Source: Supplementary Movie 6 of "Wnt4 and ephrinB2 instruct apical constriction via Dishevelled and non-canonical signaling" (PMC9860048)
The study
The authors use Xenopus laevis embryos to ask which signals act on neural plate cells during neural tube closure, when the cells can narrow their apical (outer) ends by actin-myosin contraction. They deplete proteins with morpholino oligonucleotides (MOs) and add back mRNAs.

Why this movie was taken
To follow F-actin live in cells with altered Wnt ligands. All cells shown carry GFP-UtrCH (green), a utrophin domain that binds F-actin without stabilizing it. MOs and RNAs were injected with GFP-UtrCH mRNA into the D1.1 blastomere at the 16-cell stage. Four labelled conditions: Control MO (top left), Wnt4 MO (top right), Wnt4 MO + Wnt4-myc (bottom left), Wnt4 MO + Wnt5-myc (bottom right). In each pair, the right image is the wider field and the left image magnifies its red dashed box. Confocal, single plane near the apical side, neural plate held flat under a coverslip, stages 14 to 15. One frame per 15 s, under 10 min of live imaging per the methods; no clock is printed. Scale bar 50 µm (wider fields).

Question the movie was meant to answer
How does apical F-actin in neural plate cells look and change over time in each condition, and do the conditions differ?

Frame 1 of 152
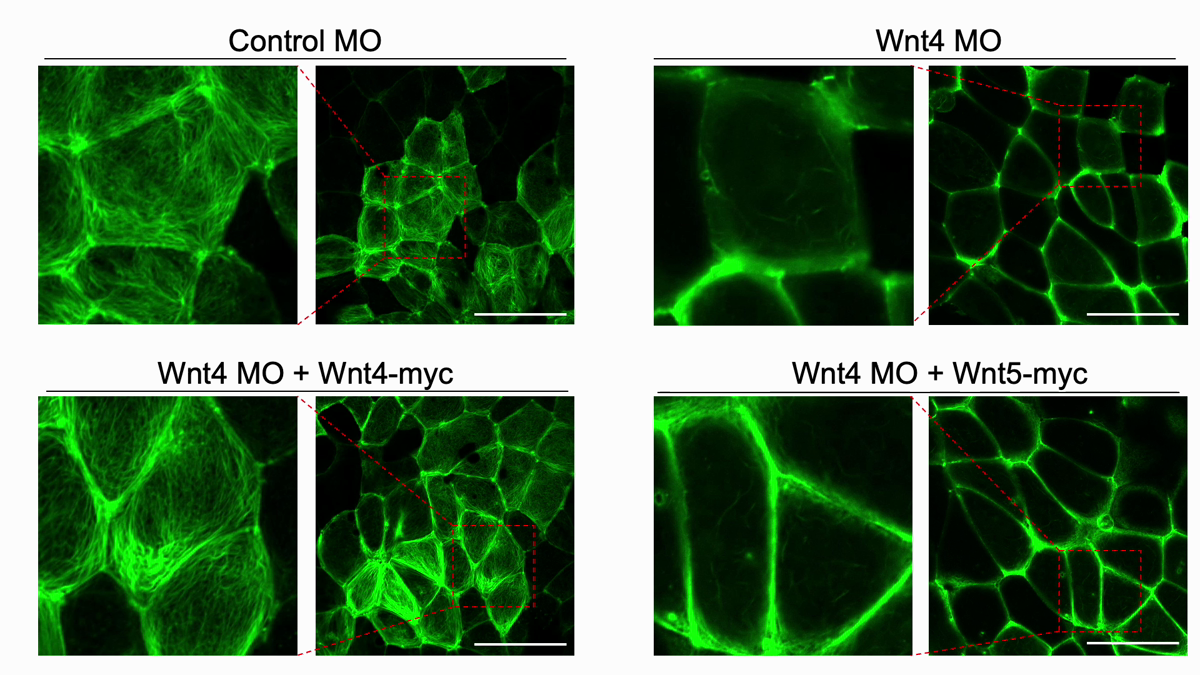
Neural plate cells form an epithelial sheet that rolls into the neural tube partly by apical constriction. Actin at the apical surface normally forms two linked pools: a belt along the cell-cell junctions and a medioapical network spanning the free surface. Myosin II pulls on both, and the junctions pass that tension to neighbouring cells. Here GFP-UtrCH reports F-actin but not myosin or force; dark neighbours are probably cells that did not inherit the injected mRNA. The experiment asks whether Wnt4 is needed for this apical actin, and whether Wnt5 can replace it.

The conditions already differ. Control cells carry a dense medioapical mesh of fine filaments that gathers toward the junctions and vertices. Wnt4-depleted cells keep strong junctional F-actin, but their centres hold only faint, scattered short filaments, so the loss falls mainly on the medial pool. Wnt4-myc restores the mesh in many cells, with thick bundles converging on some vertices, which argues against an off-target MO effect. Wnt5-myc cells keep bright junctions and nearly empty centres, so rescue seems specific to Wnt4. A focal plane slightly too deep would also empty the centres, though the few medial filaments suggest the cortex is at least partly in focus. One frame cannot show turnover or constriction.

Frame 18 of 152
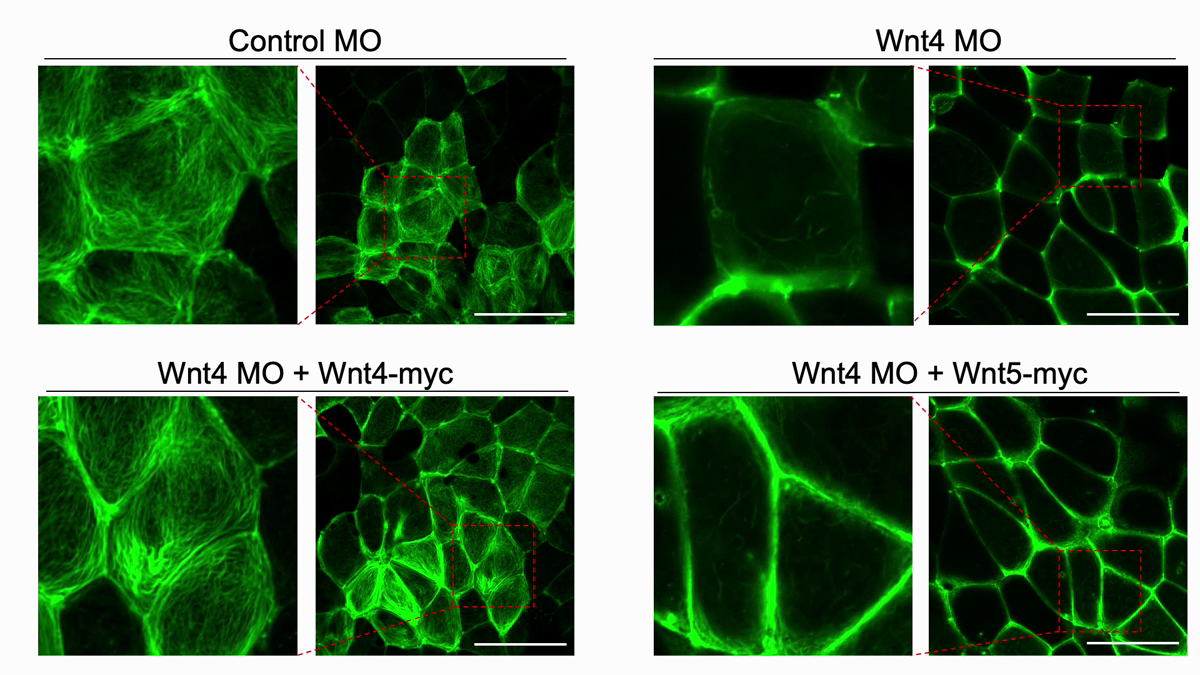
The medial actin is remodelling in every condition, but each keeps its starting architecture. In control cells individual filaments shift and rearrange while the mesh stays equally dense, as expected if assembly and loss are balanced. The Wnt4-depleted cell still makes medial filaments: short, curved ones change position and become somewhat clearer in its lower half, but they stay sparse and never link into a mesh. Wnt4 loss therefore probably reduces filament formation, stability or crosslinking rather than abolishing assembly. These resolved filaments weaken the concern that the plane is too deep. The whole Wnt4 MO field drifts and dims by almost a fifth, however, so bleaching or a focus change is under way and could sharpen them.

With Wnt4-myc, the thick bundle beside one vertex starts to split into strands, with little loss of F-actin so far, while the surrounding mesh persists, perhaps as local tension or crosslinking relaxes. Wnt5-myc centres remain nearly empty, but one shared junction begins to swell near its lower end, where F-actin roughly doubles within the minute. Most other junctions hold steady, so this is a local event. Apical outlines hardly change, so no constriction is evident.

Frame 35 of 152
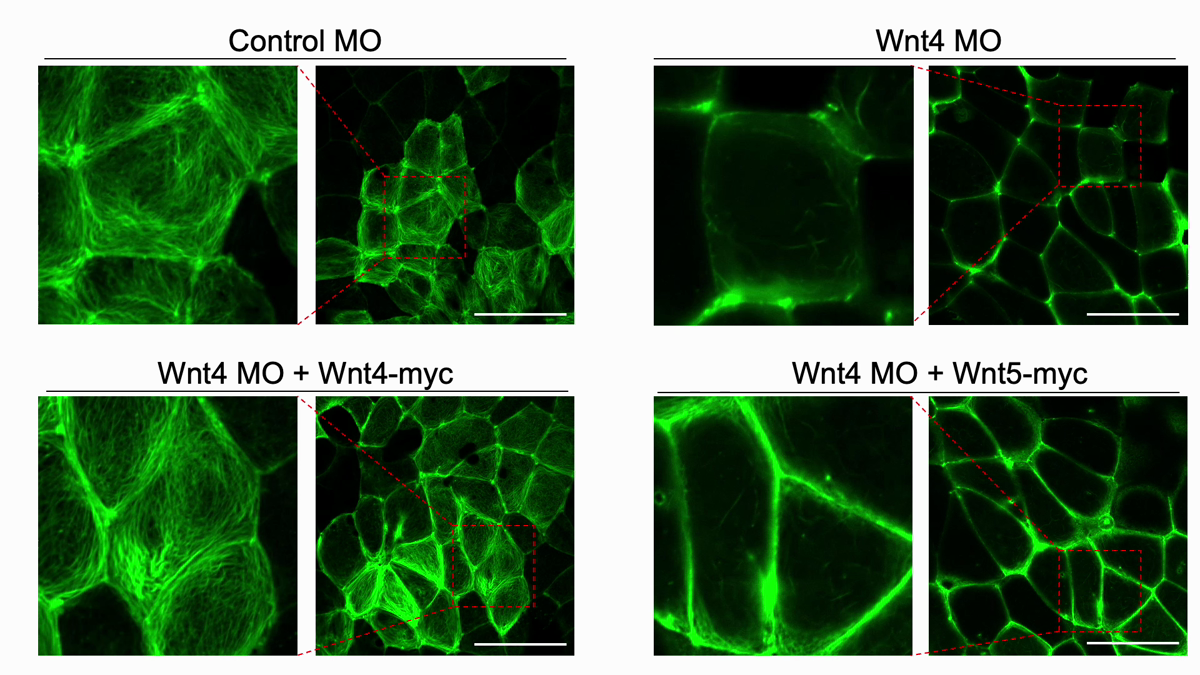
Each condition keeps its own actin architecture while filaments turn over or slide within it, so the Wnt4 difference looks like a steady state rather than a passing phase. In the central control cell, the medial mesh becomes coarser and less even: filaments gather into bundles with darker gaps between them, and a band along one edge joins two vertices more distinctly. Myosin pulling or crosslinking could produce this, but myosin is not labelled.

In the Wnt4-depleted cell, a small group of short medial filaments stays recognisable while its members shift. Their persistence makes very rapid disassembly a less likely explanation; too few filaments or poor crosslinking would fit better. With Wnt4-myc, the bundle beside the vertex persists as a splayed fan, so its earlier splitting did not progress to loss.

Wnt5-myc cells keep adding F-actin along the lower part of the shared junction, which now carries almost three times its starting amount after 2 min, but their centres stay nearly empty. Junctional actin can thus remodel without medial recovery. Signal across the rest of this field is steady, so local actin assembly or inflow is likelier than a focus change, although a tilted junction could also look thicker. Apical outlines show no clear narrowing.

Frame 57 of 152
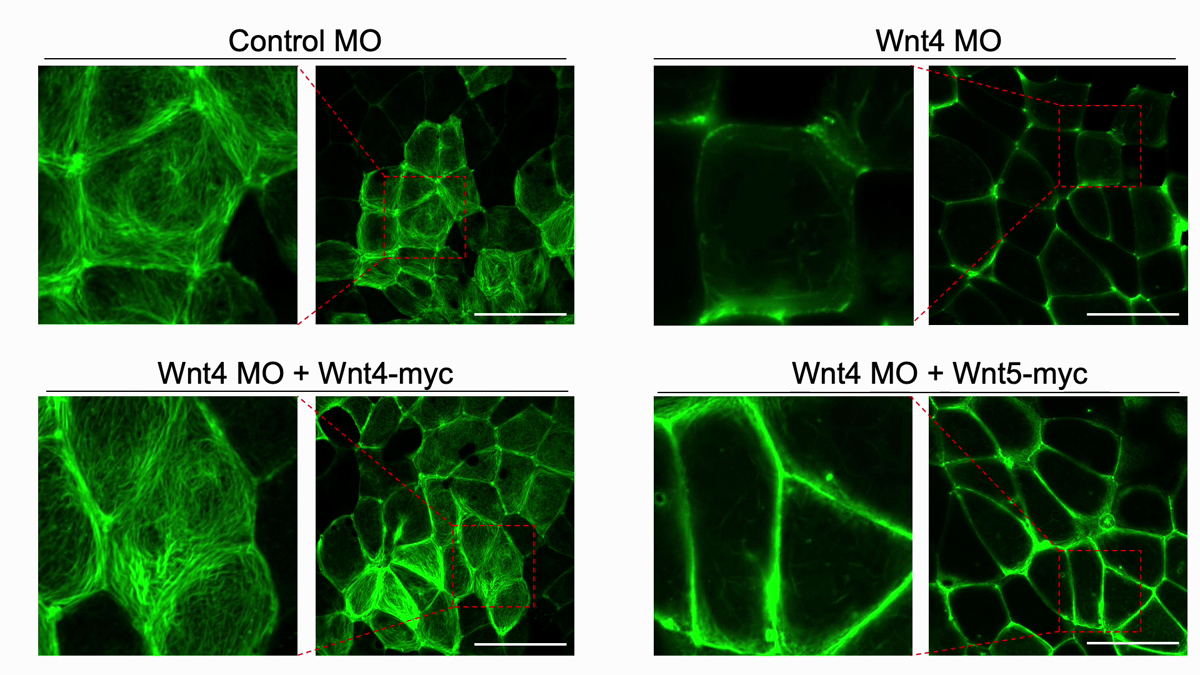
The medioapical actin keeps rearranging without a cell switching between dense and sparse states. In the central control cell, filaments curve into a more ring-like mesh inside the junctions, while the band joining two vertices persists. The Wnt4-myc fan beside the vertex spreads into finer, wavy filaments that blend with the mesh, resuming its earlier loosening. As it does, medial F-actin in the centre of the same cell rises by roughly 15%. Local bundles can therefore come apart without loss of the network, probably as crosslinking or tension shifts.

In the Wnt4-depleted cell, the group of short filaments breaks up into scattered fragments, so disassembly may contribute to the sparse medial pool, although filaments could also slide or leave the focal plane. F-actin signal along its lower junction falls too, but cells across the whole field keep dimming together, so bleaching or focus explains much of this and it is not evidence of local junctional loss.

Wnt5-myc cells keep the thick lower junction, slightly past its peak, and a neighbouring junction starts to brighten partway along. Their centres stay nearly empty, showing no delayed rescue. Apical outlines still show no clear narrowing.

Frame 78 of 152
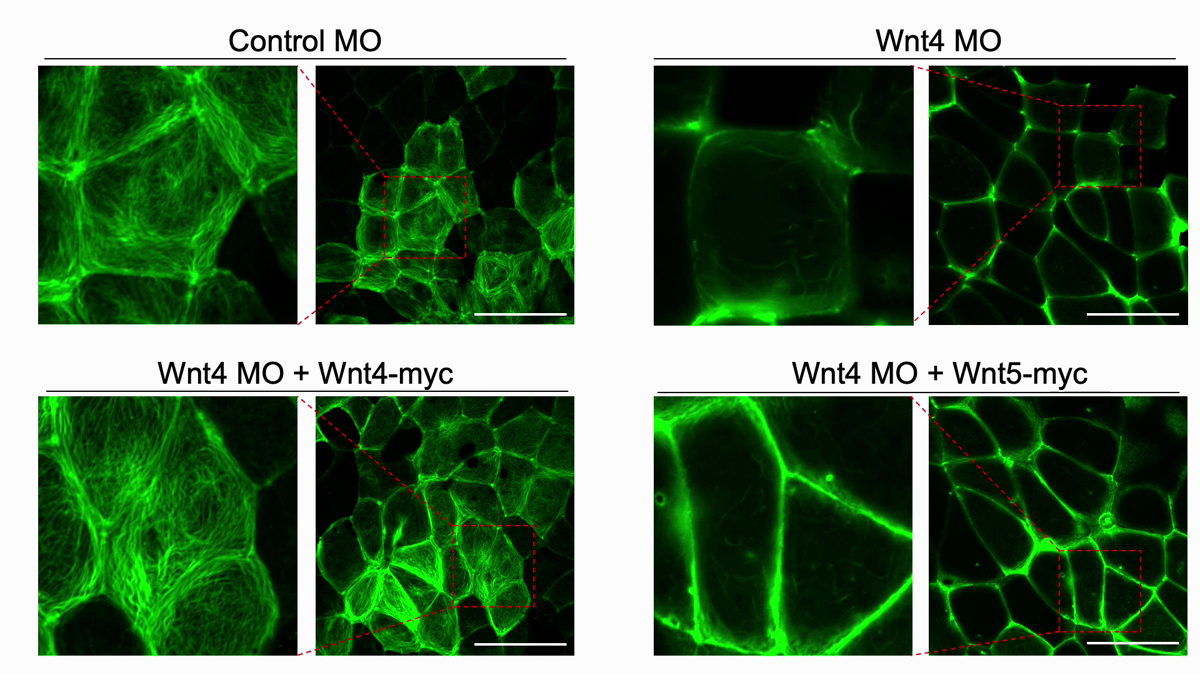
Junctional actin proves more changeable than the medial difference between conditions. In the Wnt5-myc cells, F-actin broadens into a soft-edged swelling partway along a neighbouring junction, building to several times its starting level in about a minute and then just passing its peak, while the long-lived thickening low on the shared junction slims. Such local, opposite changes are hard to explain by one uniform focus shift; local actin assembly or filament flow is likelier, though a tilting junction could contribute. A few faint, short filaments show in these cells' centres but never form a mesh, so Wnt5 still does not substitute for Wnt4.

The Wnt4-depleted cell has not fired an actin burst at its lower junction. Cells across its whole field brighten together by about a third or more in one 15 s step, ending the long decline, while a faint actin patch in a dim neighbour fades at the same moment. An adjusted focal plane or imaging setting explains this better than biology, and it also explains why the medial filaments look clearer. They remain sparse and unlinked.

Control cells keep a dense, rearranging mesh. With Wnt4-myc, filaments align into longer streams between the fan and the cell above, possibly under tension, and the compact F-actin at the vertex beside the fan disperses. Apical outlines again show no clear narrowing.

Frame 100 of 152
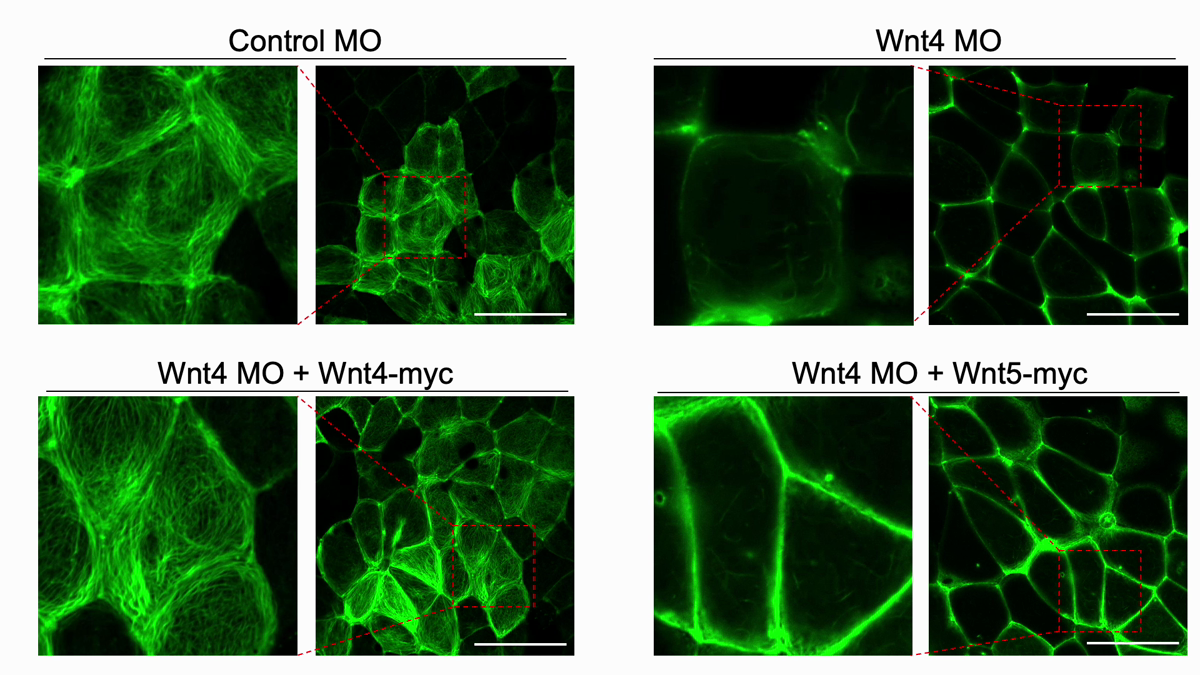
Junctional F-actin accumulations rise and subside within the movie while the medial difference holds. In the Wnt5-myc cells, the swelling on the neighbouring junction loses nearly half of its peak within about a minute and then levels off, with a milder thickening left just above it. The shared junction also continues to slim near its lower end and settles at about one and a half times its starting level. Each junction therefore went through its own rise and fall, minutes apart, which fits local assembly and disassembly, or flow along the belt, although changing junction tilt remains possible. A few medial specks and short filaments still form no mesh.

In the Wnt4-depleted cell, the lower junction dims by about a tenth, as does the rest of its field, so no separate loss of junctional actin is shown. The cell retains a few longer, thin medial filaments that stay unlinked. A dim neighbour shows a star-like actin cluster that brightens as the field dims, having faded when the field brightened. This opposite behaviour suggests the top of that cell is coming into focus rather than assembling new actin.

With Wnt4-myc, the streams above the fan resolve into a sharper line reaching an upper vertex, so part of what I called streams was probably junctional actin. Control cells keep remodelling a dense mesh. No apical narrowing is evident.

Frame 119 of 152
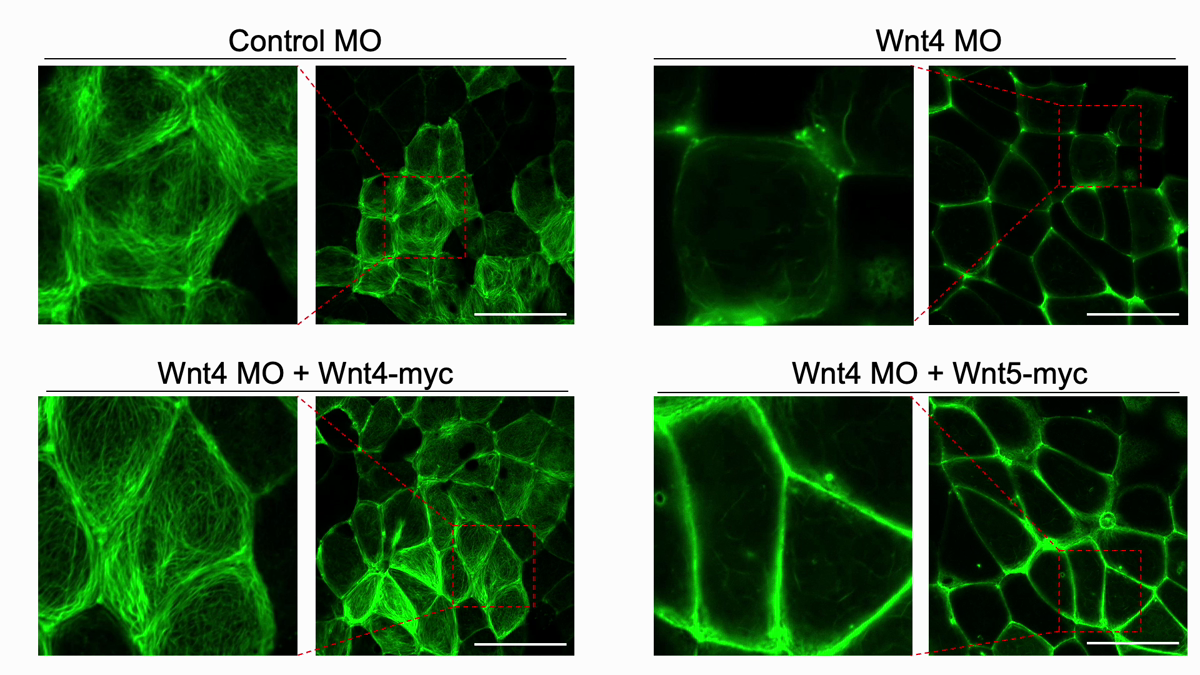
Medial filaments keep reorganising without any cell moving between dense and sparse states, so mesh organisation looks more labile than the difference between conditions. In the central control cell, the ring-like pattern softens into a more even mesh, and filaments run more clearly alongside the lower junction. The band between two vertices slims but persists. Filament sliding and turnover could both do this.

With Wnt4-myc, the fan loosens further as its filaments separate, while F-actin builds up at other vertices of the same cell. The vertex beside the fan, which had dispersed, partly re-forms, and a bundle starts to thicken along the lower boundary where it meets the opposite vertex. Actin may thus shift from the medial bundle to vertices and junctions, although flow and new assembly cannot be told apart here.

In the Wnt4-depleted cell, F-actin at the lower junction persists, dimming only slightly with the rest of the field, and thin filaments curve along the cell margin without forming a mesh. The neighbour's star-like cluster becomes a brighter round patch of fine mesh about 7 µm across, probably more of that cell's top coming into focus. Wnt5-myc cells show only scattered faint medial filaments between strong junctions. Apical outlines still show no clear narrowing.

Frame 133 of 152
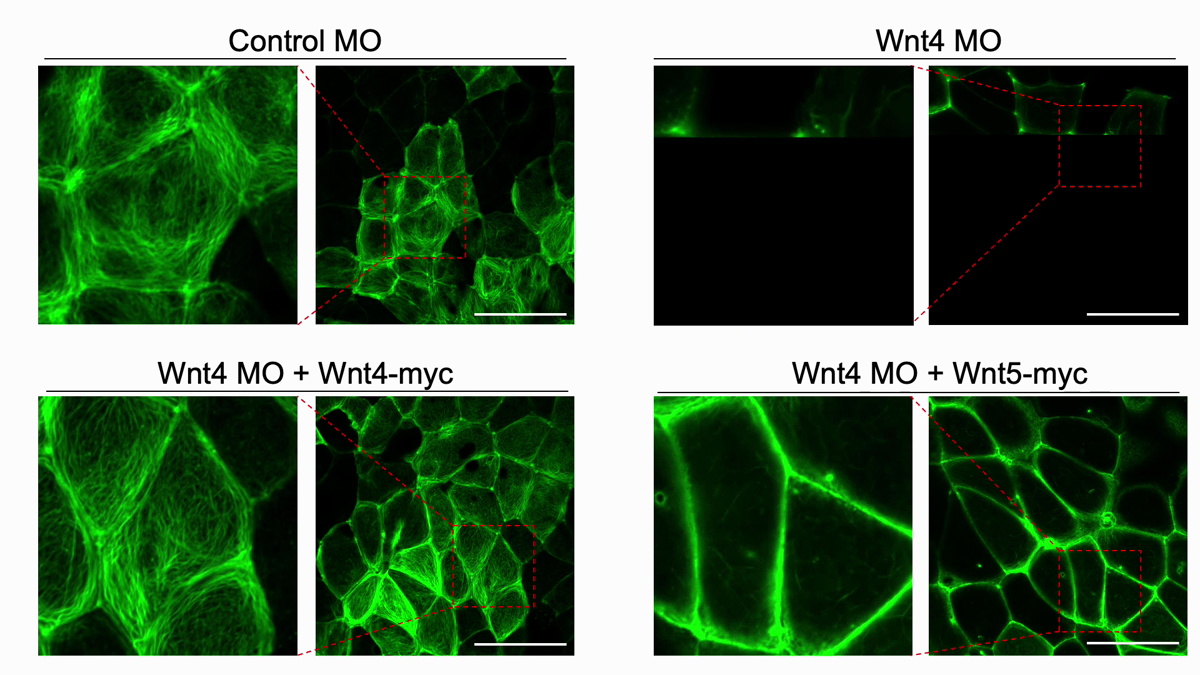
The Wnt4-depleted cells do not lose their actin here: recording simply stops partway through an image, cutting off that condition along one straight line across cells and junctions in both views, while the strip above keeps its junctional F-actin. Until then, the cell holds its sparse state, with thin filaments shifting along its lower margin but never linking into a mesh, and its lower junction stays strong up to the cut.

The other conditions keep remodelling. In the central control cell, filaments curve around a ring-like pattern again, so the softening was reversible, and the very centre thins slightly. With Wnt4-myc, the bundle along the lower boundary thickens into a bright bar anchored at a vertex, while the fan dwindles to loose strands beside a small tuft left within the mesh. F-actin is therefore still concentrating at junctions and vertices as the old medial bundle disperses, as might happen if tension or crosslinking moves to the cell edge. Wnt5-myc cells still have strong junctions and a few unlinked medial filaments. No apical narrowing is evident, and the Wnt4-depleted cell can no longer be followed.

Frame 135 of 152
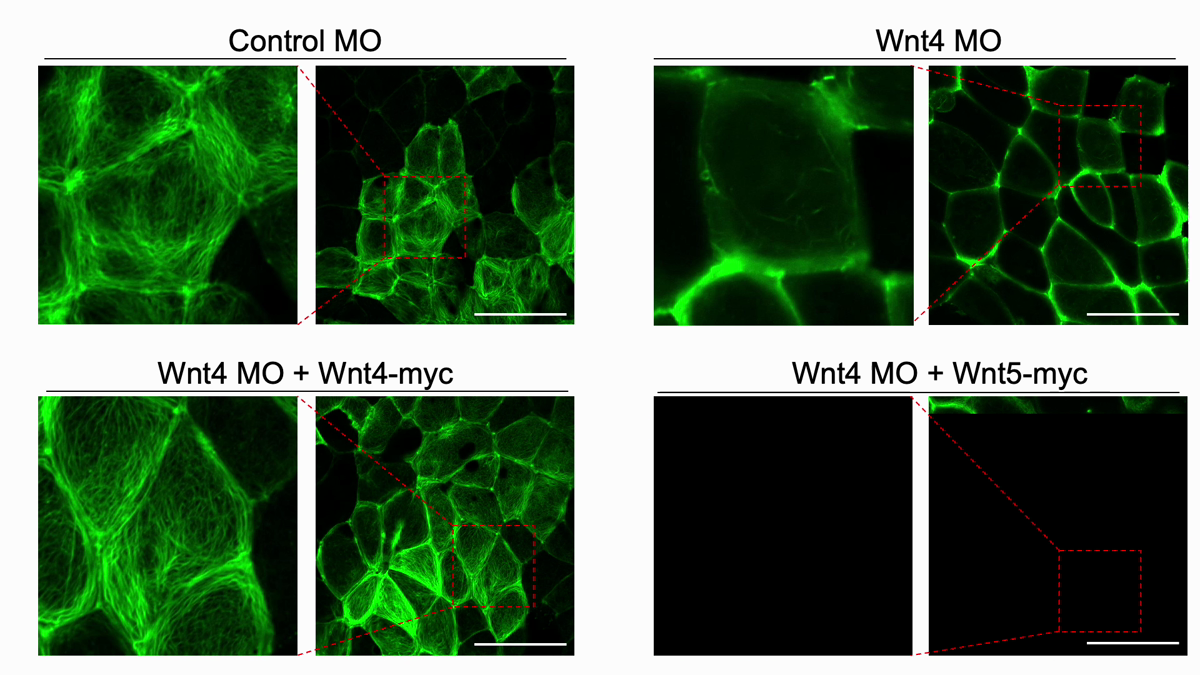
No biological transition separates these two frames. The control and Wnt4-myc cells keep their dense medial meshes almost unchanged. The Wnt4-depleted cells reappear whole, with strong junctions and a few unlinked medial filaments, but this is not F-actin recovery. Neighbouring cells all return at once, as bright as at the start and shifted back together, undoing the earlier drift and placing the bright lower junction well inside the magnified field again. The same filaments lie in the same places as in the opening image, so the clip has restarted from the beginning, and these cells add no independent evidence.

The Wnt5-myc cells have not lost F-actin either: their image is now cut along a straight line, leaving only a thin strip with bright junctions. Until then, they showed no rescue of the medial mesh.

